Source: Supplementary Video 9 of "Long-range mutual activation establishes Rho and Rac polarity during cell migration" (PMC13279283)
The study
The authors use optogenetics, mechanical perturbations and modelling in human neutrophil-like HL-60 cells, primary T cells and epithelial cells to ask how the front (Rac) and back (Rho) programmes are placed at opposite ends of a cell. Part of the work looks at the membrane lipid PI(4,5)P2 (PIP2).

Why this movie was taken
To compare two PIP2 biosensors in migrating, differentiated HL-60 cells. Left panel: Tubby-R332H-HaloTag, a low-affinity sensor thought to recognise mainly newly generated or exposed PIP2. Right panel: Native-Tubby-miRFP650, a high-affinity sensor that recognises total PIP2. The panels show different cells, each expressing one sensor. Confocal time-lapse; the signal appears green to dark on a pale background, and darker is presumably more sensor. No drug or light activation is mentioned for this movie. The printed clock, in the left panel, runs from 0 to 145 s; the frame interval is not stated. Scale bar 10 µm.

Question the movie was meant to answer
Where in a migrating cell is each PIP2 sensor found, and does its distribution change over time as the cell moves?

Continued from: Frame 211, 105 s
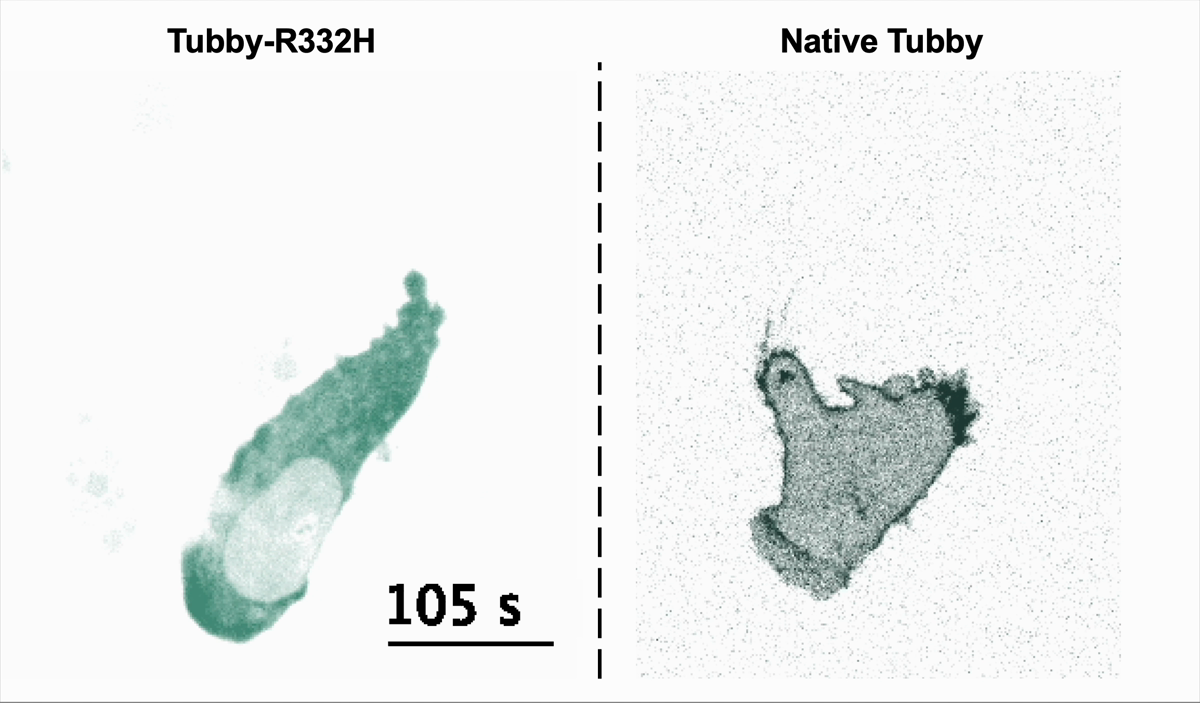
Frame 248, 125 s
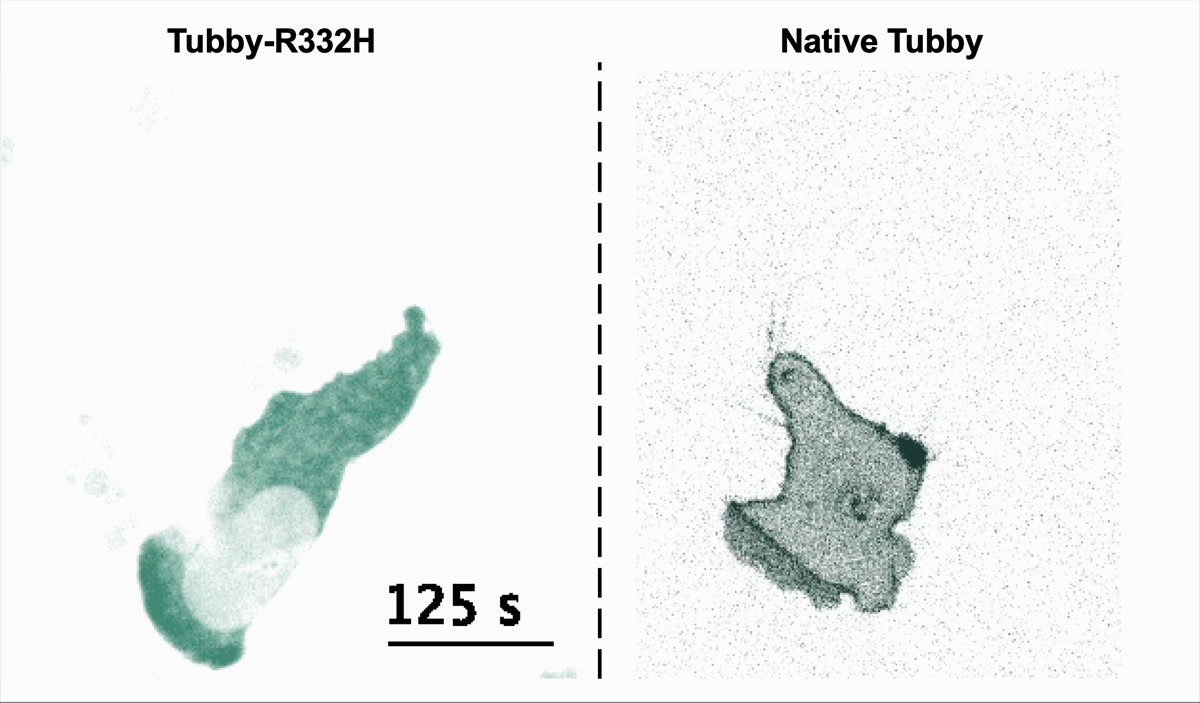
The native Tubby cell turns its revived corner into a broad front and packs the losing one away. The veil creeps outward only about 1 µm, 2 µm at most, while from about 115 s a second lobe grows 2–3 µm beside it, probably as Rac activity spreads along this side. The collapsed front is pulled in about 4 µm, its spikes smoothing into a compact, very dense knob, consistent with myosin contraction gathering PIP2-rich or crumpled membrane. The veil's outer rim is faint, but its interior rises to about one and a half times the density of the body by 120–125 s, so I was too quick to treat such veils as sensor-poor. Because this veil is barely advancing, the rise may mean that it is thickening or folding, or gaining PIP2 as it slows. A cluster in the body sharpens by 120 s, perhaps endocytic vesicles, folds or, since tubby domains cluster where endoplasmic reticulum meets the plasma membrane in other cells (PMC10445746), such contacts. The original rear barely moves and its spot fades.

The R332H cell advances its front about 2–3 µm, mostly late, and its nucleus and tail follow by about 2 µm. The nucleus becomes waisted between a dense frontal crescent and a rear that is almost as strongly labelled: the front averages only about 1.1 times the rear. The pale strip beside the nucleus may simply contain little cytoplasm.

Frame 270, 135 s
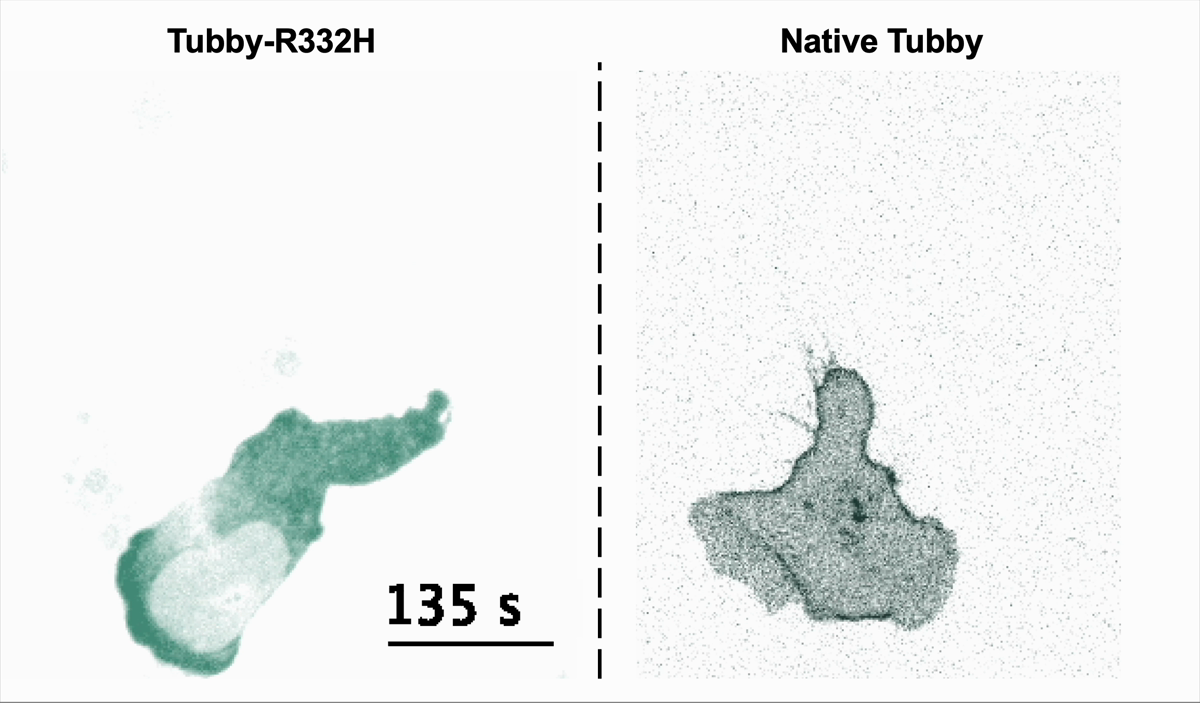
The native Tubby cell spreads into two fronts at once, swinging its rear into a narrow stalk between them, probably because Rac activity now spans both sides while contraction is confined to the uropod. The second lobe widens by nearly 3 µm beside the dense knob, and the opposite veil by about 2 µm. The veil's dense interior pales as it spreads, restoring the link between protrusion and low sensor, whereas the edge between the fronts gains a sharper rim where advance stalls. The knob shrinks to a small remnant within 10 s: a crumpled membrane reservoir unfolding into the spreading cell could explain this, as could PIP2 loss or movement out of focus. The body cluster condenses into a few clear puncta.

The R332H cell pulls its tail about 5 µm, sharply bending its rear. Its nucleus advances about 2 µm, faster than the front, squeezing the dense crescent into a thinner band. The crescent stays dense while narrowing, yet similar signal fills the rear, so enrichment at the front is again only partial.

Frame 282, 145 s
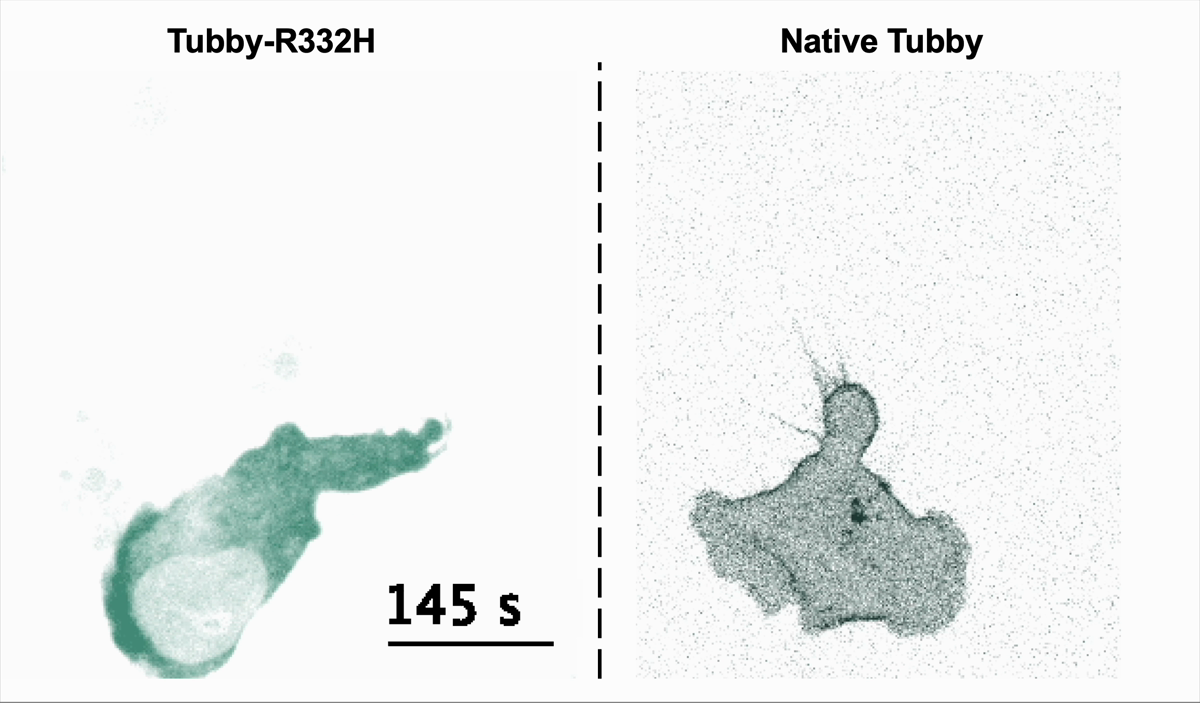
The native Tubby cell keeps both fronts and tightens its uropod. The rear stalk pulls in by about 1 µm and rounds into a rimmed knob above a narrow neck, trailing retraction fibres, probably through Rho-driven myosin contraction. One front advances nearly 1 µm with a faint rim. The other veil hardly moves, and its outer corner rounds up with a denser edge while the line at its base fades. Total PIP2 is again clearest along rear, flanks and stalled edges. One body cluster persists while the smaller puncta around it fade, without visible fusion.

The R332H cell advances its front about 1 µm or more; part of the leading edge now passes out of the imaged field. Its nucleus becomes a smoother oval, its rear edge moving forward about 1.7 µm, and the pale strip behind it partly fills with sensor, fitting cytoplasm flowing in. The frontal crescent persists, averaging about 1.15 times the rear, but the tail stays well labelled. R332H thus keeps a modest frontal bias that native Tubby's faint advancing rims lack, yet without a volume marker this movie cannot separate exposed PIP2 from cytosolic sensor.

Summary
HL-60 cells crawl by protruding at a Rac-driven front and contracting a Rho-driven rear, and PIP2 may link these programmes by anchoring membrane to cortex; ezrin, for example, is opened by binding PIP2 (PMC5400502). Neither Rac, Rho, actin nor myosin was imaged here. Both cells started polarised and advanced 3–4 µm in the first 20 s. The R332H cell split its front around the nucleus by 40 s, ran two competing fronts until about 70 s, then retracted one by 95 s and kept a single axis to 145 s. Its frontal cytoplasm averaged about 1.4 times the rear at first and 1.6 times at 65 s, but only about 1.0–1.2 times from 90 s on, after the losing front was absorbed; total in-focus signal hardly changed, so sensor was redistributed. The native Tubby cell turned repeatedly: it chose one lobe by 50 s, opened a new front from a flank by 80 s, collapsed that front into a dense patch by 105 s, and spread two fronts beside a narrow uropod by 145 s. Native Tubby lined flanks, rear and failing edges, and was usually faint on advancing rims, although one slowly creeping veil filled to about 1.5 times the body's density at 120–125 s.

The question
Partly answered. R332H favours the front (0, 40 and 65 s) and moves with it, but it fills a thick zone of cytoplasm rather than a membrane rim, sits in failing protrusions (80 s) and nearly equals the front in the rear from 95 s. That cytoplasmic look is expected of a sensor that associates poorly with membrane in other cells (PMC10445746). Native Tubby favours flanks, rear and retracting edges (0, 40 and 80 s). Throughout the movie its rim was weaker where the edge had just advanced and stronger where it had just withdrawn, whereas R332H showed a weaker, opposite trend. Native rims change within 5–10 s of an edge stalling. A higher total PIP2 at the back agrees with work reviewed for other migrating cells, where gradients are often modest (PMC8855053). The movie therefore shows different, dynamic distributions. With one cell per sensor, no volume or membrane marker, a clipped display at the densest R332H front, and possibly different focal depths (only the R332H cell shows a clear nuclear void), it cannot show that R332H reports newly exposed PIP2.

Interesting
First, native Tubby's rim on the failing front began to rise by 95 s, as advance stopped, and kept rising while the edge withdrew. Rising PIP2 might help end protrusion by restoring membrane–cortex attachment. Confidence is low: across the movie the rim followed the preceding edge movement more closely than it predicted the next, so it may be a consequence of stalling, and folding could contribute. Imaging native Tubby faster, with a Rac sensor and an inert membrane marker, would establish the order, and acute PIP2 depletion would test cause.

Second, the very dense knob at 125 s shrank within 10 s as neighbouring lobes spread and the cell's outline regained about 15% of its area, while total in-focus sensor rose slightly. It may be a folded membrane reservoir that unfolds to supply new fronts; simple loss from focus fits less well. Confidence is low to moderate, since PIP2 turnover could look similar. Volumetric imaging with a membrane dye and tension measurements could distinguish these.

Third, the nucleus sat in the cleft between the R332H cell's fronts (40–65 s), then moved toward the eventual winner mostly after 70 s, in step with the loser's first retreat and after the winning finger had begun to extend. Its position may therefore follow front choice, or reinforce it, rather than set it. Confidence is moderate for the timing, low for cause. Tracking many cells, and comparing enucleated cytoplasts, would test this.

